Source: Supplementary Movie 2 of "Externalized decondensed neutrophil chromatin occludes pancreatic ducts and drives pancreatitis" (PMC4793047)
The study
The authors examine neutrophils in inflamed pancreas of humans and mice, and test how individual components of pancreatic juice act on neutrophils in culture. Bicarbonate is one such component, reaching up to 150 mM in the juice.

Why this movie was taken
It is a live-cell test of bicarbonate. Freshly isolated human blood neutrophils (PMN) were added to the bottom of a chamber slide filled with CO2-saturated, pre-warmed 150 mM NaHCO3 with 5% fetal calf serum, and kept at 37 °C. Both DNA dyes were in the medium: propidium iodide (red), which is excluded by intact membranes and so marks DNA of permeabilised cells or DNA outside cells, and Hoechst 33342 (green), which enters living cells. The colours are overlaid on a grey transmitted-light image. Single panel, no untreated control shown. Such recordings ran for up to 60 min at 20x or 60x; the frame interval, magnification and scale of this movie are not given.

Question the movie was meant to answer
Do the shape, dye staining and DNA of neutrophils change in bicarbonate, and if so, how and when?

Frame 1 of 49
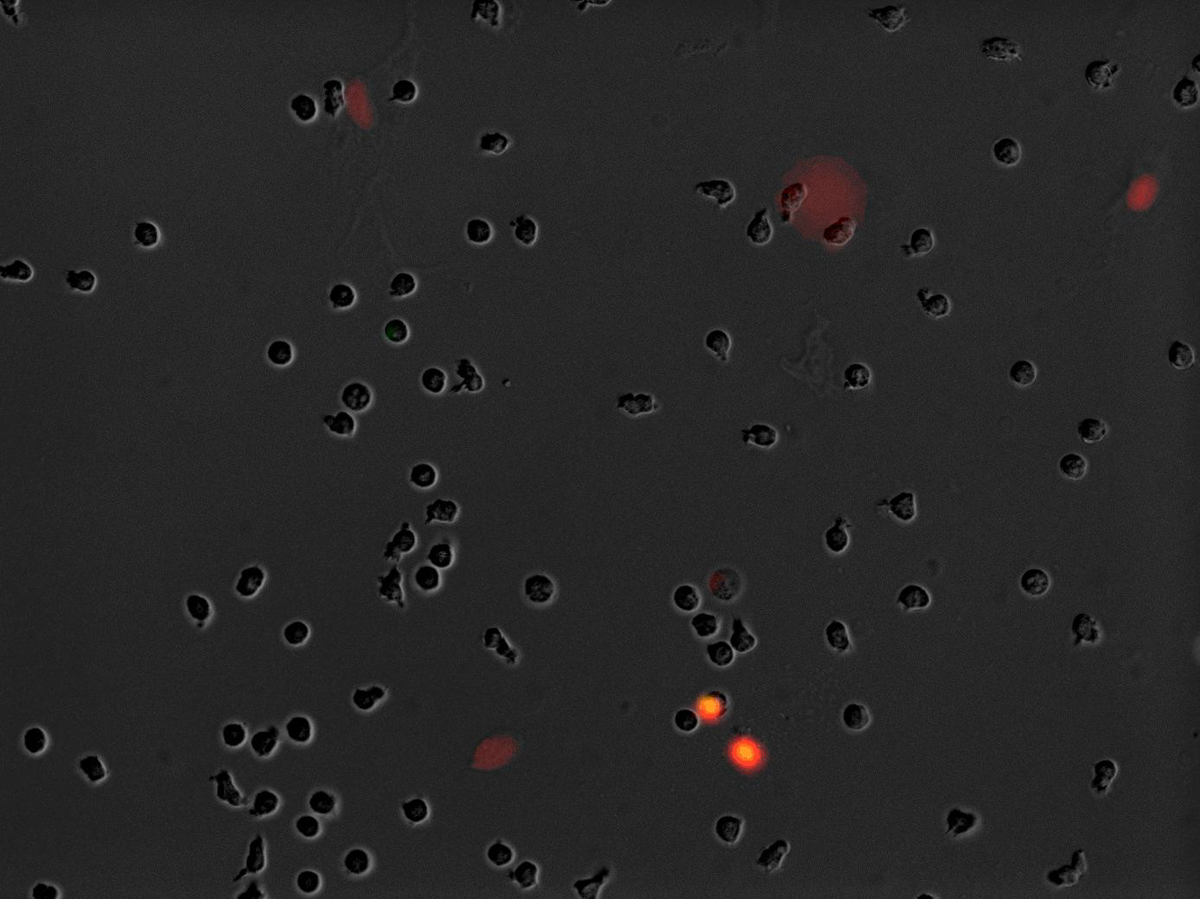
These are human blood neutrophils, short-lived white cells that crawl by pushing out actin-rich protrusions and keep their DNA packed in a lobed nucleus. In other work, strong stimuli can make them loosen that chromatin, through histone citrullination or granule proteases, and release it as extracellular traps (NETs). The experiment asks whether bicarbonate at pancreatic-juice concentration pushes them that way, perhaps by shifting pH and ion balance. Propidium iodide reports DNA exposed by membrane failure or release, and Hoechst reports DNA that it can reach in intact cells.

At this point most neutrophils have intact membranes: they are compact, phase-dense and exclude propidium. Many are round, while others are polarised, with ruffled fronts or tail-like extensions, so the cytoskeleton is probably already active, although one frame cannot show movement. Hoechst is barely detectable, with a faint signal in one round cell, so the dye has probably not yet accumulated to visible levels.

A few sites already have accessible DNA. Two compact bodies stain strongly with both dyes, probably dead cells, and one paler, enlarged cell is partly propidium-positive. The broad propidium cloud and the dim ovals could be released chromatin or nuclei of other, flattened cells. Being present at the start, they cannot be credited to bicarbonate with confidence.

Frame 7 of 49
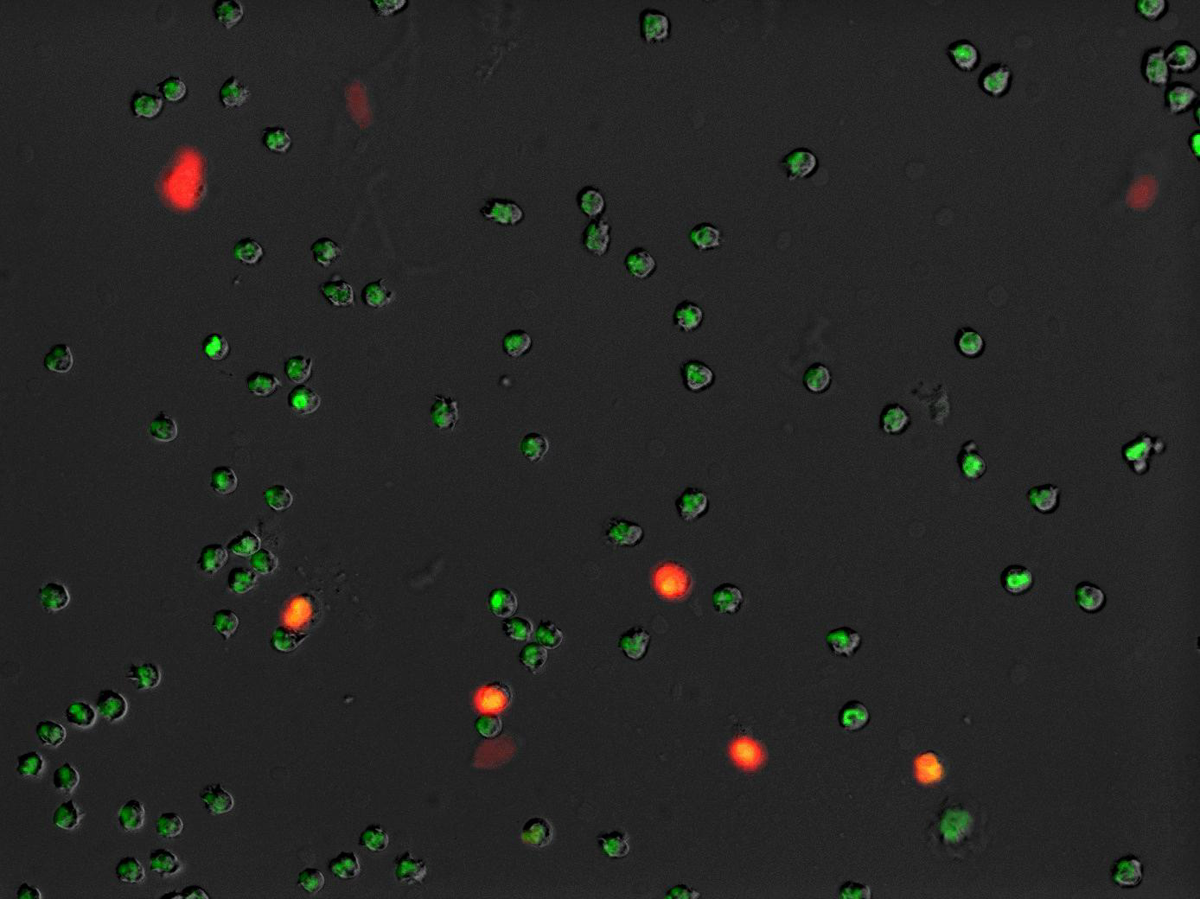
The neutrophils are loading Hoechst while most keep their membranes sealed: nearly every cell now has a stained nucleus without propidium. The gradual, population-wide rise probably reflects dye entry, and alone does not show chromatin loosening. Many cells have exchanged elongated tails for rounder bodies with short, ragged projections, suggesting cytoskeletal remodelling. They drift together in one direction, by roughly a cell diameter per frame, so this is medium flow rather than crawling.

A minority are losing their membrane barrier. One cell stained with Hoechst first, then swelled, gained propidium and was soon surrounded by granular debris, a sequence fitting lytic death. The cell that was partly propidium-positive at the start has filled in too, and others are following. Another looks enlarged, with diffuse Hoechst and almost no propidium, but it has stopped drifting and has a thin, ragged skirt all round. It has probably attached and spread, so its broad nucleus may be flattened rather than decondensing. No DNA strands are visible, so NET release is not established.

The earlier "cloud" drifted with the cells, sharpened and then stopped, so it was probably a DNA-containing body that sank into focus and settled.

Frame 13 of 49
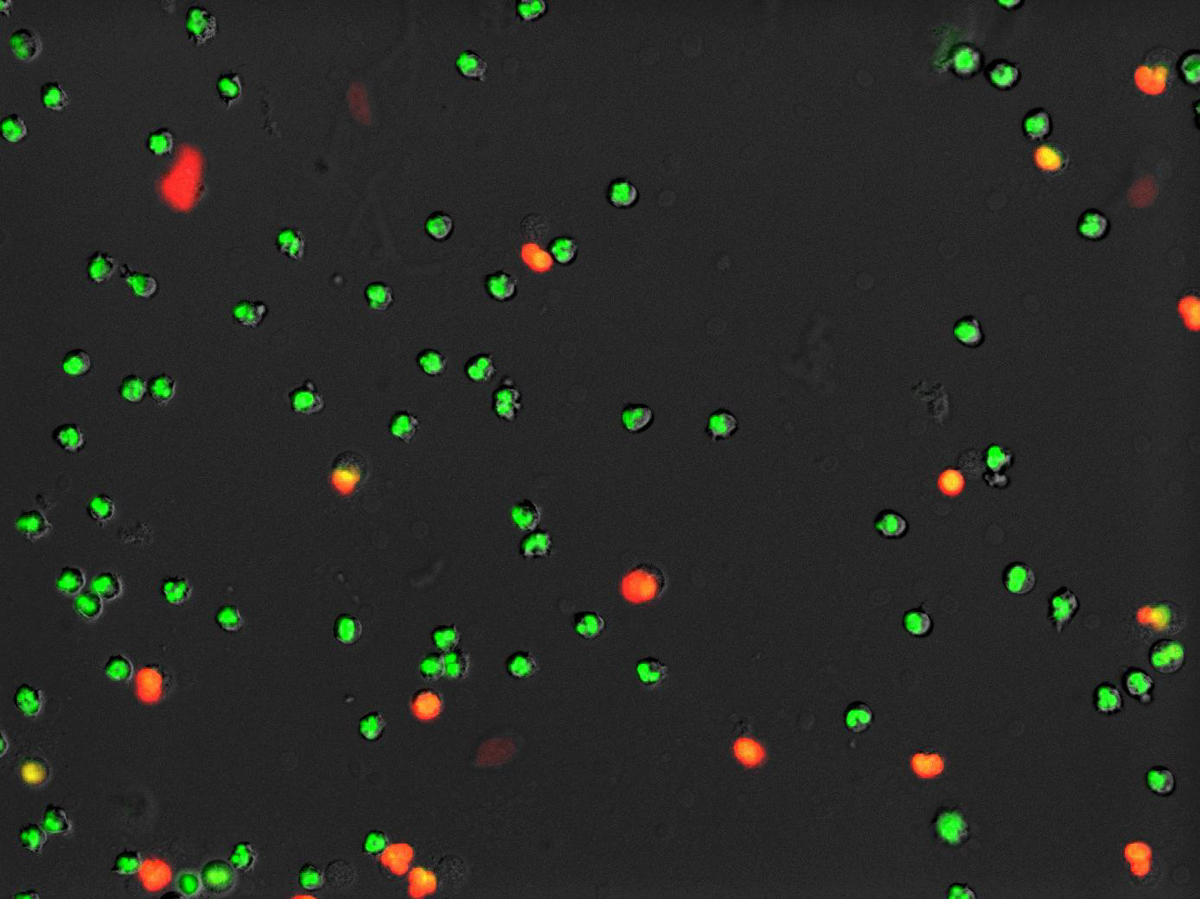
Membrane failure is now spreading: brightly propidium-positive cells rise from about five to well over a dozen, and several are seen converting in view. The failure is abrupt: one tailed neutrophil excludes propidium, then a frame later is a pale, swollen body with its nucleus at one side. Propidium is strongest on the part of that nucleus facing away from the pale body, so the nucleus is probably being pushed out through a local breach as cytoplasm is lost. Ionic, osmotic or pH stress, or a death programme, could cause this; the movie cannot separate them. Some stained nuclei remain lobed, so permeabilisation need not await full decondensation.

A few lysed cells rest on the glass while neighbours are carried past, but others, including the tailed one, keep drifting, so lysis does not by itself anchor a cell. Survivors still load Hoechst around lobed nuclei. The enlarged, spread cell has drawn in its skirt and its Hoechst is more compact again, with no propidium, which supports reversible spreading rather than decondensation. A feathery Hoechst-positive patch drifts in beside one cell; it could be extracellular DNA, but lacks clear propidium.

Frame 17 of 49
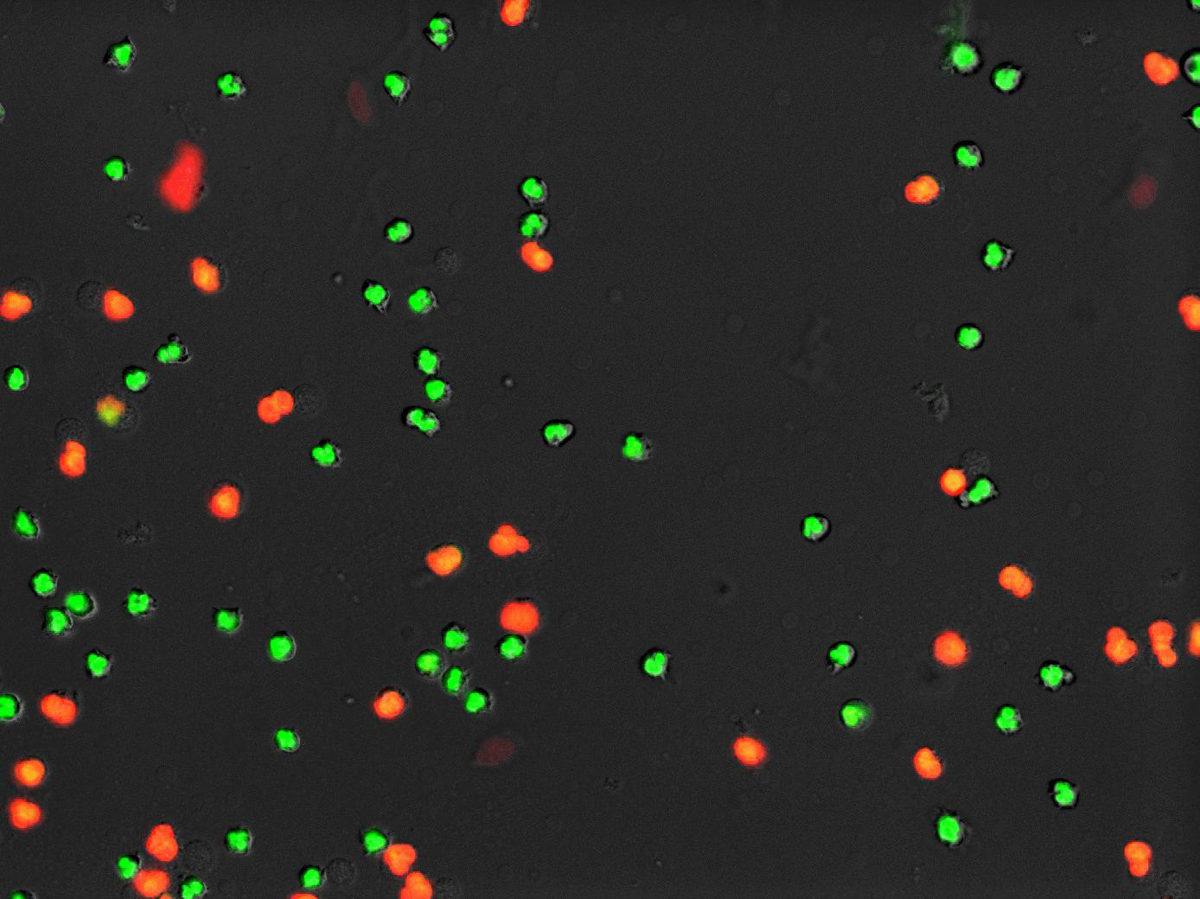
Lysis is accelerating: propidium-positive cells nearly double, from about 18 to just over 30, with many conversions in view, so drift alone does not explain the rise. The steps are now clearer. One ruffled neutrophil loses its projections and becomes a smooth, swollen sphere that still excludes propidium; one frame later it is a pale ghost beside a bilobed, propidium-bright nucleus. The cortical actin probably fails or detaches, water enters and the membrane gives way. Another cell fills from partial to strong propidium staining over two frames, so dye binding lags the breach slightly.

The nucleus swells mostly after the breach: its outline changes by about a tenth beforehand, then grows two- to threefold in area within about two frames, and the unstained image shows the larger outline too. Stronger staining may exaggerate the factor. Chromatin probably expands once ionic control is lost, yet many nuclei keep their lobes. In NETosis driven by other stimuli, chromatin expands inside the intact cell before the membrane ruptures (PMC6138659), so this order differs. It favours lysis with nuclear extrusion over spread NETs. No strands are visible, although the fluorescence background is cut to zero, which would hide faint ones.

Fading Hoechst probably reflects competition or energy transfer from propidium rather than lost DNA. Many neutrophils remain ruffled and sealed.

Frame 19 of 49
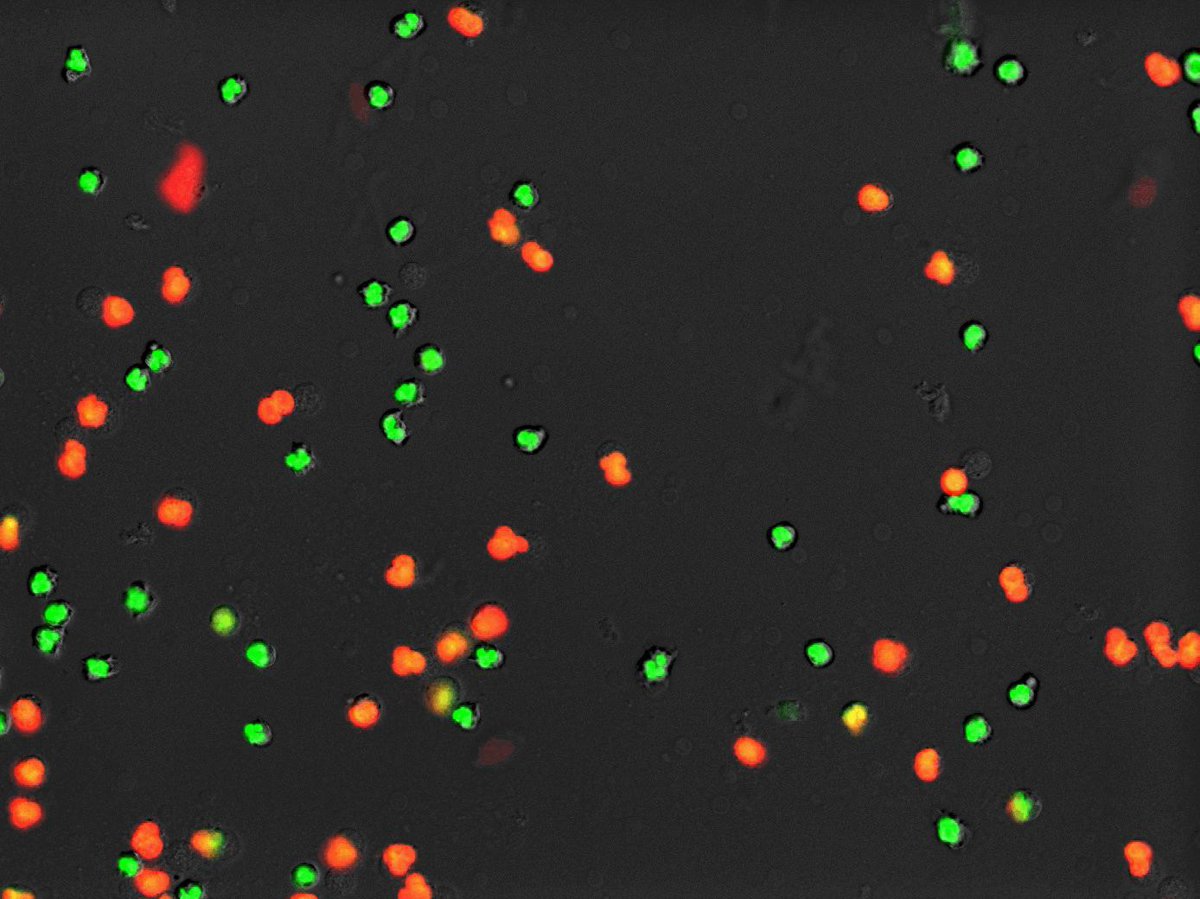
Lysis has now reached roughly half the neutrophils: propidium-positive cells rise from about 33 to about 45 in two frames, and about a dozen cells convert in view. Within one tight group, three neutrophils breach within two frames while a fourth and another close neighbour keep propidium out. Leaked proteases could help neighbours fail together, but their similar exposure or chance would do the same.

One cell shows the order clearly: it sheds its ruffles and becomes a smooth sphere with a blurred Hoechst-stained nucleus, and only then takes up a little propidium. Its nuclear outline may therefore soften before or during the breach, although focus could contribute. Others keep recognisable lobes as they fill, one with a pale ghost alongside, so they expose a swollen nucleus rather than spreading DNA strands.

Several half-filled nuclei carry propidium on the side facing away from the pale cell body, while the part still within the body keeps mainly Hoechst. In the smooth spheres, too, the nucleus lies against one edge with the cytoplasm on the other. The nucleus therefore probably leaves through a breach beside it, and its emerging part meets the dye first. Drift between colour exposures explains this poorly, because cells that barely move can show it.

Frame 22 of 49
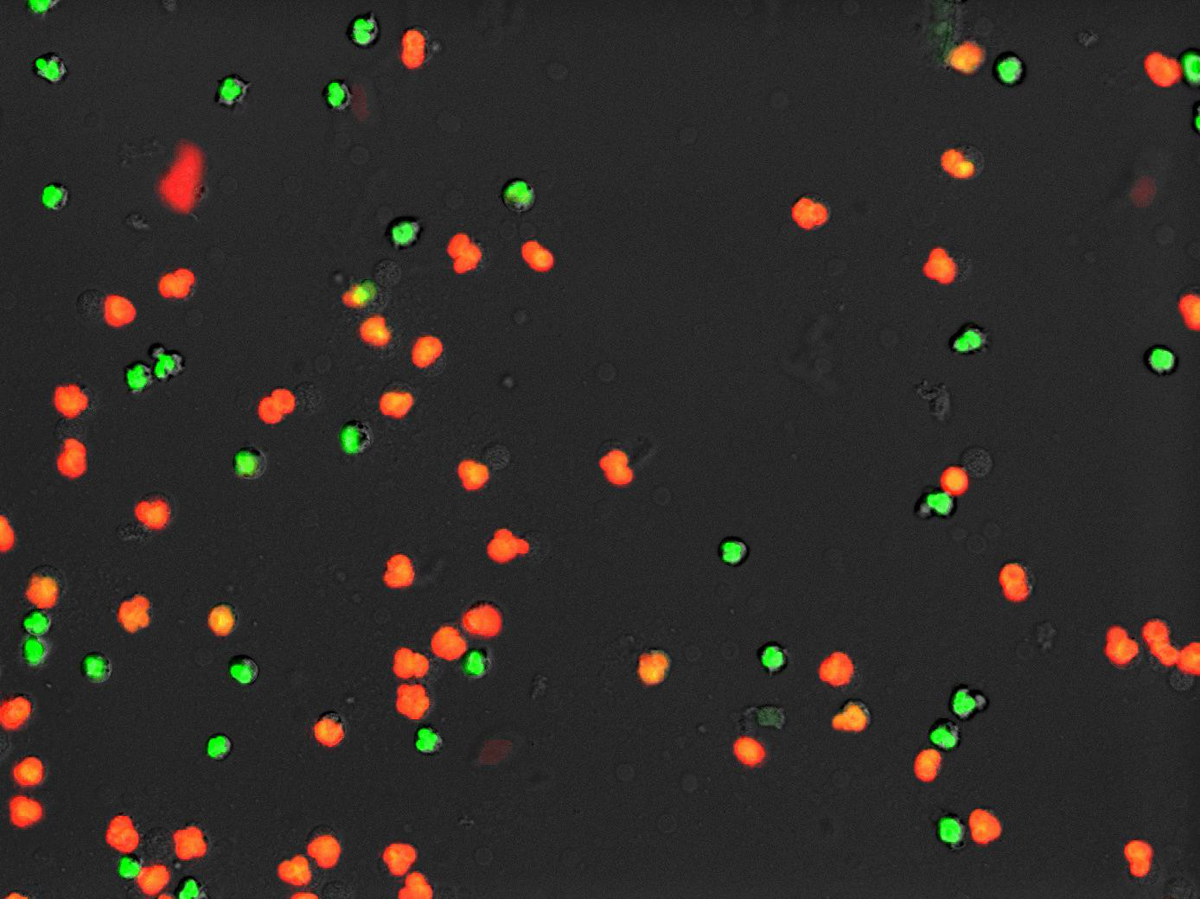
Lysis keeps progressing: propidium-positive neutrophils rise from about 45 to the mid-50s, so intact cells are now a minority. About one sealed cell in nine breaches per frame. In one loose chain of five neighbours, the middle cell breaches first, then those on either side, and an end cell is half-filled by now. The fifth is still sealed, with its nucleus at one edge and dark, ragged cytoplasm. The outward order would fit leaked damage, but across the field recent breaches have not clustered among neighbours beyond chance, so each cell probably reaches its own limit.

The half-filled end cell shows the exit of the nucleus: one part outside the pale body has propidium, while the part still inside keeps Hoechst alone.

One ruffled cell rounds up with a blurred Hoechst nucleus, takes up propidium unevenly, then fills completely, yet its exposed nucleus is clearly multilobed. The earlier blur therefore need not mean lost lobes; a swelling cell lifting its nucleus out of focus could explain it. Another nucleus fills over at least three frames, so breaches probably differ in size.

The feathery Hoechst patch still lacks clear propidium, weakening its reading as extracellular DNA. No strands are visible.

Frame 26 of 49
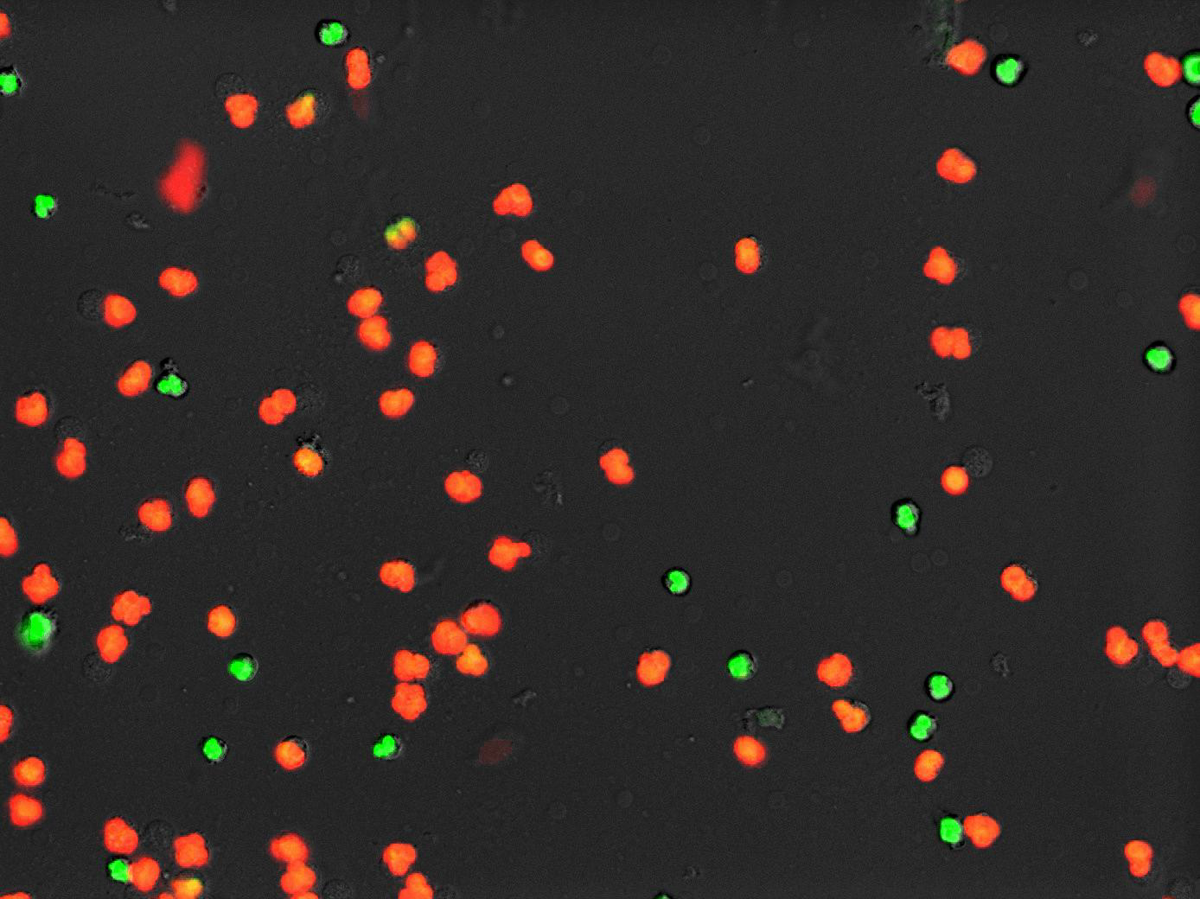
Lysis continues without clear slowing: sealed neutrophils fall from about 32 to about 20, with roughly ten conversions followed in view. The smooth, swollen state with a blurred nucleus now looks like a useful warning of failure: several such cells admit propidium in the next frame, one leaving a pale ghost beside its nucleus. A ruffled cell first smooths, with a trace of propidium, then fills one frame later. Its touching neighbour keeps its protrusions and stays sealed, so contact with a lysed cell is not enough to trigger rupture.

The last sealed cell of the five-cell chain fails differently. It admits propidium in the next frame without first becoming a smooth sphere, fills over about three frames and keeps dark, granular cytoplasm attached, perhaps because its breach is small and its cytoskeleton holds the remnants. Lysis therefore has at least two forms: most cells swell and leave a pale ghost, and a few keep condensed cytoplasm.

Most exposed nuclei remain lobed and sharply edged; no strands appear.

Two sealed neighbours become one large, hazy Hoechst body without propidium. They have probably overlapped or lifted out of focus, though swelling or DNA spreading in one remains possible.

